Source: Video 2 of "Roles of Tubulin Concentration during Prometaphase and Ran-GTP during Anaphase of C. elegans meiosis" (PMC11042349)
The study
The authors examine how the C. elegans oocyte meiotic spindle, which has no centrosomes, assembles and segregates chromosomes. One part uses auxin-induced degradation to test the Ran pathway, by removing RAN-3 (the Ran-GEF, which makes Ran-GTP) or RAN-2 (the Ran-GAP).

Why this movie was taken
It is the RAN-3-depleted example, to be compared with a control movie. Worms carrying RAN-3::AID::HALO and TIR1 were kept on auxin for 4 h, then anaesthetised and filmed in utero in a single focal plane by spinning disk confocal. GFP::tubulin (green) reports microtubules and the spindle; mCherry::histone (red here) reports chromosomes. One panel covers meiosis I and II. No clock or scale bar is seen in the supplied frames. The methods give 30 s intervals for meiosis movies, but the times in the related figure do not all fit this, so the interval is unsure.

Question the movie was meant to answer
Without RAN-3, how do the spindle and chromosomes behave through the two meiotic divisions, and where does each chromosome set go?

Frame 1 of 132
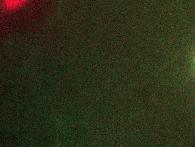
The C. elegans oocyte must discard three quarters of its chromosomes in two divisions, using a spindle built without centrosomes. Normally, after the nuclear envelope breaks down, tubulin polymerises around six bivalents, microtubule bundles are sorted into two poles, and the spindle shortens and rotates against the cortex. Anaphase then sends one chromosome set into a polar body; meiosis II repeats this with sister chromatids. RAN-3, the chromatin-bound exchange factor, loads Ran with GTP. In other systems, Ran-GTP near chromosomes frees spindle assembly factors from importins, so depleting RAN-3 tests whether the oocyte needs that cue to build a spindle, and to segregate and expel chromosomes correctly.

At this moment no meiotic spindle or chromosome set can be recognised. GFP::tubulin is weak and diffuse through most of the field, as expected of largely unpolymerised tubulin in cytoplasm, though the focal plane may simply miss the spindle. The intense mCherry::histone at one corner is compact chromatin, possibly sperm in the spermatheca or a neighbouring nucleus; its identity is unclear. Tubulin is brighter at the opposite edge, which could be a structure just entering view. The meiotic stage therefore cannot be assigned yet, and this emptiness is not evidence of a RAN-3 phenotype.

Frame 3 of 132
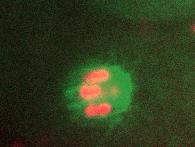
The oocyte has already concentrated tubulin around its condensed meiotic chromosomes, so RAN-3 depletion has not blocked this step, though any residual RAN-3 is unmeasured. The structure is absent one frame earlier and the surroundings change with it, so this is a shift of field or focal plane, not sudden assembly.

Three two-lobed mCherry::histone bodies are most likely meiosis I bivalents, homologs still joined by chiasmata; the rest of the expected six probably lie out of the plane, one perhaps as the faint signal beside the middle bivalent. Their long axes run roughly parallel, suggesting that microtubules have begun aligning them, consistent with prometaphase or metaphase I.

GFP::tubulin forms a broad mass on one side of the bivalents and weaker patches on the other, without two clear poles. Bipolarity may be incomplete, the spindle may be tilted, or some of this signal could be concentrated unpolymerised tubulin rather than microtubules. The mass looks smooth, but the displayed tubulin signal is at its ceiling there, so a lack of visible bundles says little about polymer.

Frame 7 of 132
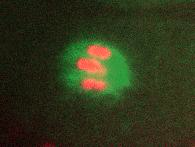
The bivalents are holding a shared alignment while the spindle turns as a unit, which suggests microtubules couple them mechanically despite RAN-3 depletion. Over four frames the long axes of all three imaged bivalents swing the same way, by roughly 15–30°, and the row leans with them by about 10°. Coherent turning could be early spindle rotation, but movement of the embryo in the uterus or a tilt through the focal plane could look the same; the sideways displacement of the whole structure is probably such movement.

No homologs have separated: the paired lobes stay joined, so anaphase I has not begun. Chromatin beside the middle bivalent now lies against it, either another bivalent joining the row or one seen at a new depth.

GFP::tubulin remains enriched on both sides of the chromosomes, still stronger and broader on one side, without two focused poles. Stable tubulin enrichment alone does not show whether that mass is polymer or soluble tubulin.

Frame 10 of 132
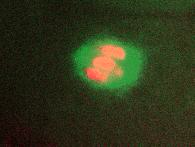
The bivalents are crowding together inside a tubulin mass that now encloses them on all sides, consistent with a spindle drawing its chromosomes toward a common plate despite RAN-3 depletion. The gaps between the three main bivalents narrow over several frames while their row leans further. Faint chromatin beside the outer bivalent becomes bright and merges with it in projection, so some crowding probably comes from other bivalents entering the focal plane as the structure turns.

GFP::tubulin has strengthened on the formerly weak side, giving a rounded ellipse elongated roughly along the bivalents' long axes. That is the shape expected of a bipolar spindle, and suggests the earlier one-sidedness was partly tilt, although new polymerisation is possible and neither end is sharply focused.

The fourth chromatin body, which I suggested might be joining the row, now lies apart on one polar side, so alignment looks incomplete. It is probably another bivalent rather than a separated homolog, since there is no coordinated anaphase separation.

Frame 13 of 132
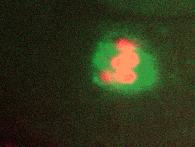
The bivalents remain arrayed across the middle of the spindle with homologs still joined, so the oocyte appears to be at or near metaphase I, with no sign yet of anaphase. Three bivalents briefly lie side by side, long axes nearly parallel and pointing toward the two tubulin-rich sides, as expected if microtubules orient each homolog pair toward opposite poles. Their clear separation then weakens my earlier reading of progressive crowding, which was probably largely tilt.

One frame later the chromatin appears as a continuous, lobed band. Because the whole spindle shifts at the same time, this more likely reflects overlapping bivalents in a new view than sudden congression. One chromatin lobe sits off the band toward one pole, joined to it by fainter signal, and another lies at the spindle's lateral edge. These could be imperfectly aligned bivalents or tilted ones partly in focus. GFP::tubulin flanks the band on both sides, supporting bipolar organisation without RAN-3, although focused poles are still not evident.

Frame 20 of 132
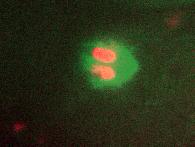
The oocyte remains at or near metaphase I: the spindle keeps its bivalents side by side, and no homologs have separated. The lobed chromatin band resolves into three elongated bivalents, confirming that it was overlap, and the lobe I placed off the band was probably one end of an aligned bivalent.

The bivalents then tilt together and drop to two in the plane, probably because the spindle keeps turning through it. Those two parallel bars could pass for anaphase sets, but the gap between them appears to be the existing space between neighbouring bivalents, and their long axes still point toward the broad tubulin-rich side.

GFP::tubulin on that side now tapers to a blunt point, which may be a pole beginning to focus, while the other side is thin. The tubulin section is modestly smaller, perhaps from the shortening known before anaphase in normal oocytes, or simply because the plane cuts the spindle differently. Bivalent orientation thus persists despite RAN-3 depletion.

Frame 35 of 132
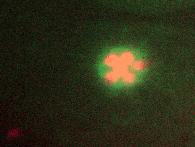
The spindle is probably shortening and compacting around its bivalents, as normal oocyte spindles do before anaphase I, while the homologs still show no coordinated separation. GFP::tubulin changes from a broad mass extending well beyond the chromosomes to a thin, rounded shell around them. The tapered side I read as a possible focusing pole is soon lost, so it gives little evidence of stable pole formation.

Turning contributes to this change. Long bivalents give way to four shorter, rounder bodies, then a four-lobed chromatin cluster with a fifth body beside it, as expected when bivalents are viewed nearer end-on, toward a pole. The near-loss of both signals partway through is defocus, since both return, rather than spindle disassembly.

The bivalents fuse in outline, separate and fuse again, so the present cluster is probably mostly overlap. The lateral body could be a poorly aligned bivalent or simply part of an end-on ring. Without a side view, shortening and spindle polarity in this RAN-3-depleted oocyte remain provisional.

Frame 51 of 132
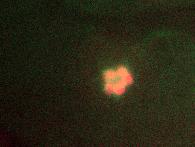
The oocyte has probably entered anaphase I, so homologs appear to separate despite RAN-3 depletion. Beforehand, the lateral body joins the rosette, leaving about five chromosomes around a central one. This is the end-on arrangement familiar from normal *C. elegans* oocytes, and suggests the body was an aligned bivalent rather than a stray.

After a brief defocus and tighter crowding, the focal plane passes in order through one chromatin group, a block of GFP::tubulin, and a second group. The first group has tubulin bulging from one margin; the tubulin block then fills a round area with only blurred or marginal mCherry::histone at its edges; the second group has tubulin emerging from its opposite margin. Two groups with tubulin on facing sides are what homolog sets flanking a central spindle would give, and a single tilted metaphase plate would not easily show this reversal.

The second group resolves into a smaller ring of about five lobes around a tubulin-containing centre, probably one homolog set seen end-on, with a sixth chromosome perhaps out of plane. Its partner has left the focal plane, so neither complete segregation nor polar-body fate can be judged.

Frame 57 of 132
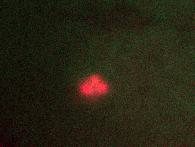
The oocyte is in anaphase I, with microtubules packed between the separating homolog sets and largely gone from their outer faces. The chromosome ring dims and breaks up around a core of GFP::tubulin, as expected if the plane passes from one set into the central spindle. After an abrupt change of view, a curved cap of mCherry::histone sits over tubulin on its inner side only. Central-spindle microtubules are known to push chromosomes apart in normal oocytes [PMC5684144], and this arrangement suggests that such a structure forms despite RAN-3 depletion.

The current chromatin is a compact, three-lobed group without enriched tubulin, while cytoplasmic GFP persists. It lies away from the cap, toward the side that the cap's tubulin faced, so it is probably the outer part of the other set rather than the same set again. Which of the two is meant for the polar body remains unclear.

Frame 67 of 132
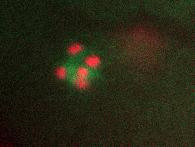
The oocyte has probably finished anaphase I and is starting to build its meiosis II spindle, so chromosomes can still organise tubulin around themselves after RAN-3 depletion. First, one homolog set lies edge-on as a compact plate, with weak GFP::tubulin fanning from one face only, toward where the other set's cap had been. This fits two sets facing each other across a central spindle, and the fainter signal suggests those microtubules are disassembling. The plate then breaks into separate bodies, which end up spread wider than the plate was, with tubulin newly concentrated between them. A turn alone would not easily explain both changes.

The five mCherry::histone bodies are probably paired sister chromatids, with a sixth out of plane. They share no plate or axis and tubulin shows no clear poles, as expected in early prometaphase II.

The diffuse histone signal on the side the tubulin had faced is probably the partner set out of focus. Whether it lies in a first polar body or still inside the embryo cannot be told, so expulsion is not shown.

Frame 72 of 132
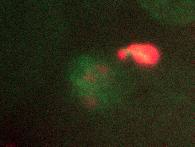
The oocyte is building its meiosis II spindle around one set of chromosomes, so RAN-3 depletion has not prevented a second round of tubulin recruitment. Before the view changes, GFP::tubulin strengthens between the mCherry::histone bodies, then appears as a wider, streaked mass among them, probably microtubule bundles being sorted. The chromosomes remain scattered without a plate, and no clear poles are seen, as expected in prometaphase II. Some of the apparent enlargement may come from a new focal depth. The later fading is probably defocus rather than disassembly, because chromosomes and tubulin dim together.

The same refocusing sharpens the diffuse histone signal into a compact, bright mass with a small lobe, beside the spindle. It covers about five times the area of a single nearby chromosome, which fits a clustered partner homolog set better than another nucleus. This set carries GFP::tubulin of its own, concentrated over part of the mass well above the cytoplasm. That could be leftover central spindle or microtubules it is newly gathering. It also borders a darker zone that could be the cell's edge, but no membrane is labelled, so whether the set has been extruded is open.

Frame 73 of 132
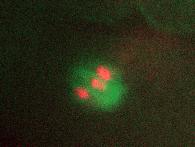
The meiosis II spindle now has its chromosomes lined up in a loose row with tubulin on both faces, so the oocyte is probably in late prometaphase II, moving toward metaphase despite RAN-3 depletion. Three two-lobed mCherry::histone bodies, probably sister chromatid pairs still joined, share nearly parallel long axes that point across the row toward the GFP::tubulin. That is the arrangement expected if microtubules orient sisters toward opposite poles. Tubulin is much stronger on one side and neither pole is focused, so the spindle may be tilted or still incompletely bipolar.

Chromosomes and tubulin brighten together in one frame, supporting defocus as the cause of the earlier fading. The apparent alignment may likewise come from a new depth, and the scatter I described may have been partly viewing angle.

The bright histone mass fades to haze as the spindle sharpens, so the partner set lies at another depth, and its true distance from the spindle cannot be read from this plane.

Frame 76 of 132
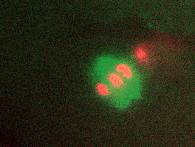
The meiosis II spindle now looks bipolar and close to metaphase, so RAN-3 depletion has not prevented this oocyte from balancing tubulin around its chromosomes. GFP::tubulin strengthens progressively on the formerly weak side until both faces of the chromosome row carry broad masses, streaked along the spindle axis. The three mCherry::histone bodies form a straighter, somewhat tighter row, with long axes still across it and no sister separation. Antiparallel bundle sorting and congression would produce this, although levelling of a tilted spindle probably contributes. The ends stay wide, one with a notched margin; spindles at metaphase I in an undepleted control oocyte are also barrel-shaped with fairly broad ends, so width alone is not a defect.

A compact histone body sharpens beyond one end of the row, outside the tubulin, while the spindle stays in focus. It is the size of one chromosome in the row and lies at the near edge of the haze left by the partner set, so it is probably a single chromosome of that set rather than a whole polar body. A chromosome lying this close to the spindle raises the possibility that the set was not expelled.

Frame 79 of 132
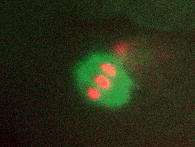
The oocyte is holding its meiosis II spindle at or near metaphase: the three chromosomes in the plane stay in one row at nearly unchanged spacing, each with its long axis across the row, and no sisters have separated. The bent chromosome nearest the outlying body straightens into a simple oval, perhaps because microtubules now pull its sisters more directly toward opposite poles, though a slight tilt could do the same.

GFP::tubulin fills out into a broad ellipse and the notch in one end disappears, so that notch is weak evidence for a lasting pole defect. Both ends remain blunt and the spindle has not shortened, suggesting that the compaction expected before anaphase has not begun.

The row turns by roughly 15°, and the outlying histone body turns with it at nearly the same distance. This favours movement of the whole embryo over spindle rotation against the cortex. It also means the outlying chromosome moves with the spindle as a unit, which a shared cytoplasm would give but a polar body pressed against the embryo could give as well.

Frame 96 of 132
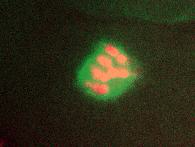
The meiosis II spindle appears to be taking in chromosomes that should have left in the first polar body, so extrusion probably failed in this RAN-3-depleted oocyte. As this starts, GFP::tubulin bulges toward the out-of-focus partner set and the tubulin section grows by about a quarter within five frames, as expected if the newcomers bring or recruit microtubules, though a new depth may contribute. The outlying mCherry::histone body moves from just outside the tubulin to the end of the chromosome row, becomes enclosed, and turns its long axis parallel to its neighbours, as expected if spindle microtubules captured it.

A further chromosome appears on the polar side facing that set and approaches the row until it touches it, consistent with congression. Out-of-focus histone at that side also draws in, and about six or seven bodies now crowd one plane, some merged into a branched mass reaching the tubulin's edge. Focal change may reveal some of them, and overlap prevents an exact count, so inclusion of the whole discarded set is unproven.

The tubulin mass then shrinks modestly and tapers, perhaps beginning to shorten, but this irregular arrangement does not show coordinated sister separation.

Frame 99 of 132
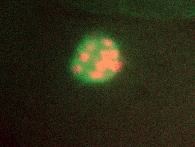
The oocyte has probably entered anaphase II, so sister chromatids can separate despite RAN-3 depletion. Three two-lobed chromosomes in the row split nearly together along their long axes. One lobe of each moves toward one pole, ending as three separate mCherry::histone bodies, the uppermost faint, while their partners stay back or shift the other way. The gaps open progressively over three frames, which focus change alone would not easily explain.

GFP::tubulin meanwhile contracts into a rounder mass and the leading chromatids reach its margin. In normal *C. elegans* oocytes, chromosomes likewise move to the poles as the spindle shortens, before the central spindle elongates.

Segregation looks uneven: the opposite side carries a large fused mass, probably partner sisters crowded against the chromosomes that approached from that pole. Those extra chromosomes, and the body at the end of the row, show no clear split. This supports failed first polar body extrusion, although which set lies nearer the cortex is unknown.

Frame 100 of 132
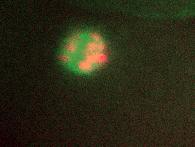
The oocyte is continuing anaphase II, with the spindle apparently starting to shift from pulling sisters poleward to placing microtubules between them. GFP::tubulin now forms a more continuous band between the two mCherry::histone groups and thins on their outer faces. The outermost chromatid on the leading side and the brightest chromatin on the opposite side both sit at or just beyond the tubulin margin. In normal oocytes, microtubules are likewise lost at the poles while the central spindle remains and lengthens.

The separation itself is at most slightly wider. The whole spindle moves and blurs in this single frame, so movement between the two channels' exposures could exaggerate how far chromatin protrudes.

Segregation still looks lopsided: two small bodies and a haze, probably the third chromatid losing focus, face a much larger chromatin mass. The body at the end of the row now runs into that mass, by joining it or by blur, and still shows no split.

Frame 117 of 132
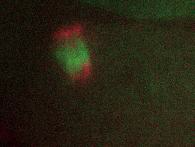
The oocyte is in mid to late anaphase II, and two steps in a row succeed after RAN-3 depletion: the spindle swings round, then the chromatid sets move apart. Within about five frames the axis joining the sets turns by roughly 75°, from nearly parallel to a dark boundary that may be the embryo's edge to nearly perpendicular, with the formerly leading chromatids ending nearest that boundary. Normal oocytes likewise rotate the spindle onto the cortex around anaphase onset. The leading chromatids blur during the turn, so part of it runs through the focal plane.

The sets then become opposed caps of mCherry::histone on either side of a GFP::tubulin block. Their separation grows fairly steadily, by about 60%, and levels off at the end, while the tubulin block shrinks to about half its area. With the outer faces nearly free of tubulin, the central spindle is the likely driver; in normal oocytes its microtubules push chromosomes apart [PMC5684144], although pulling on the outer faces is not excluded here.

The two caps are now similar in extent, which weakens my reading of lopsided segregation. No distinct laggard remains in view, so the extra chromosomes probably joined one or both sets. Tubulin has not narrowed into a midbody, and second polar body extrusion is not shown.

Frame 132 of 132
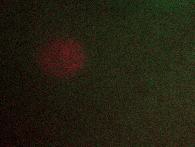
The oocyte has probably left meiosis II and packaged retained chromosomes into a pronucleus: the final view shows one large, smooth, round mCherry::histone body, wider than a meiosis I bivalent was long, as expected of decondensed chromatin inside a nuclear envelope, with no enriched GFP::tubulin beside it. It lies close to where the spindle remnant had been, which favours the maternal set. RAN-3 depletion therefore probably did not prevent nuclear formation, although no envelope marker tests this and a sperm pronucleus remains possible.

Before that, the central spindle shrinks into a compact, rounded mass, probably as its microtubules disassemble, though tilt contributes. The undepleted control does the same late in anaphase I, so this rounding, without a visible midbody, is not in itself a sign of failed cytokinesis. The chromatid set nearer the presumed embryo edge spreads into a broad arc of separate bodies along that edge, where a second polar body would form, while its partner fades from focus.

The nucleus then replaces condensed chromosomes abruptly as the surroundings change, so a time gap or new focal plane is likely. The outer set is not seen in that last view, so whether it was expelled or retained is unknown.

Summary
The oocyte builds each spindle by gathering tubulin around its chromosomes, without centrosomes. Times are frame numbers because the interval is unsure; at 30 s, the movie would last about 65 min. By frame 3, tubulin surrounds paired bivalents, which keep a largely parallel alignment through frame 20. The spindle shortens by frame 35, partly confused by turning. Homologs separate around frames 44–60: the plane crosses one set, a tubulin block and a second set, with tubulin on the sets' facing sides. By frame 67, tubulin gathers among one set's scattered chromosomes, while the partner set lies beside them, also carrying tubulin at frames 70–72. A bipolar, blunt-ended meiosis II spindle follows by frames 76–79, then bulges toward the partner set and takes in extra chromosomes by frame 96. Sister chromatids split at frames 97–99, the spindle swings by roughly 75° by frame 105, and by frame 117 two sets lie well apart on either side of a central spindle. In the last frame, after an abrupt change of view, a smooth round nucleus is present, probably the maternal pronucleus, though a sperm origin is possible. Both divisions therefore proceed far despite RAN-3 depletion.

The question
The movie answers this partly. Without RAN-3, this oocyte still assembles tubulin around chromosomes (frames 3–20 and 67–79), aligns them, and separates them in anaphase I (frames 44–60) and anaphase II (frames 97–117). The undepleted control, filmed only through meiosis I, shows the same sequence of shortening, two opposed chromatin caps and a central spindle that rounds up. What differs is chromosome fate. The partner set from anaphase I stays beside the meiosis II spindle, and chromosomes from its side enter that spindle by frame 96, so first polar body extrusion probably failed, at least partly. Second extrusion is not seen, and the final nucleus cannot show which sets it holds. One plane, no membrane marker, unmeasured residual RAN-3 and a single oocyte prevent a firm causal conclusion, and unreliable times prevent comparing anaphase speed with the control.

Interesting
First, chromosomes left behind after anaphase I appear to join the meiosis II spindle one by one (frames 76–96), and the discarded set carries its own tubulin beforehand (frames 70–72). Such chromosomes may stay competent for spindle assembly and attachment. Confidence is moderate, since focus changes contribute. Volumetric imaging with a membrane marker, following each anaphase I set, would test it.

Second, GFP::tubulin often forms a smooth mass reaching beyond the chromosomes, as at frame 20. Display saturation accounts for at least part of the smoothness, and streaks appear when the signal is weaker (frames 70–76). Some may still be soluble tubulin concentrated in the spindle region: a companion movie of tubulin labelled as unpolymerised shows it gathering around the chromosomes after the nucleus breaks down. Confidence is low. Unsaturated imaging, photobleaching and microtubule depolymerisation would separate these.

Third, extrusion probably fails at the first division although homologs separate, so chromosome separation may be uncoupled from polar body cytokinesis without RAN-3. At the second division the outer set does reach the presumed embryo edge, so positioning there looks adequate. Confidence is low to moderate. Imaging membrane, contractile ring and midzone proteins together through both divisions, with and without RAN-3, would test whether the ring or the spindle's position fails.

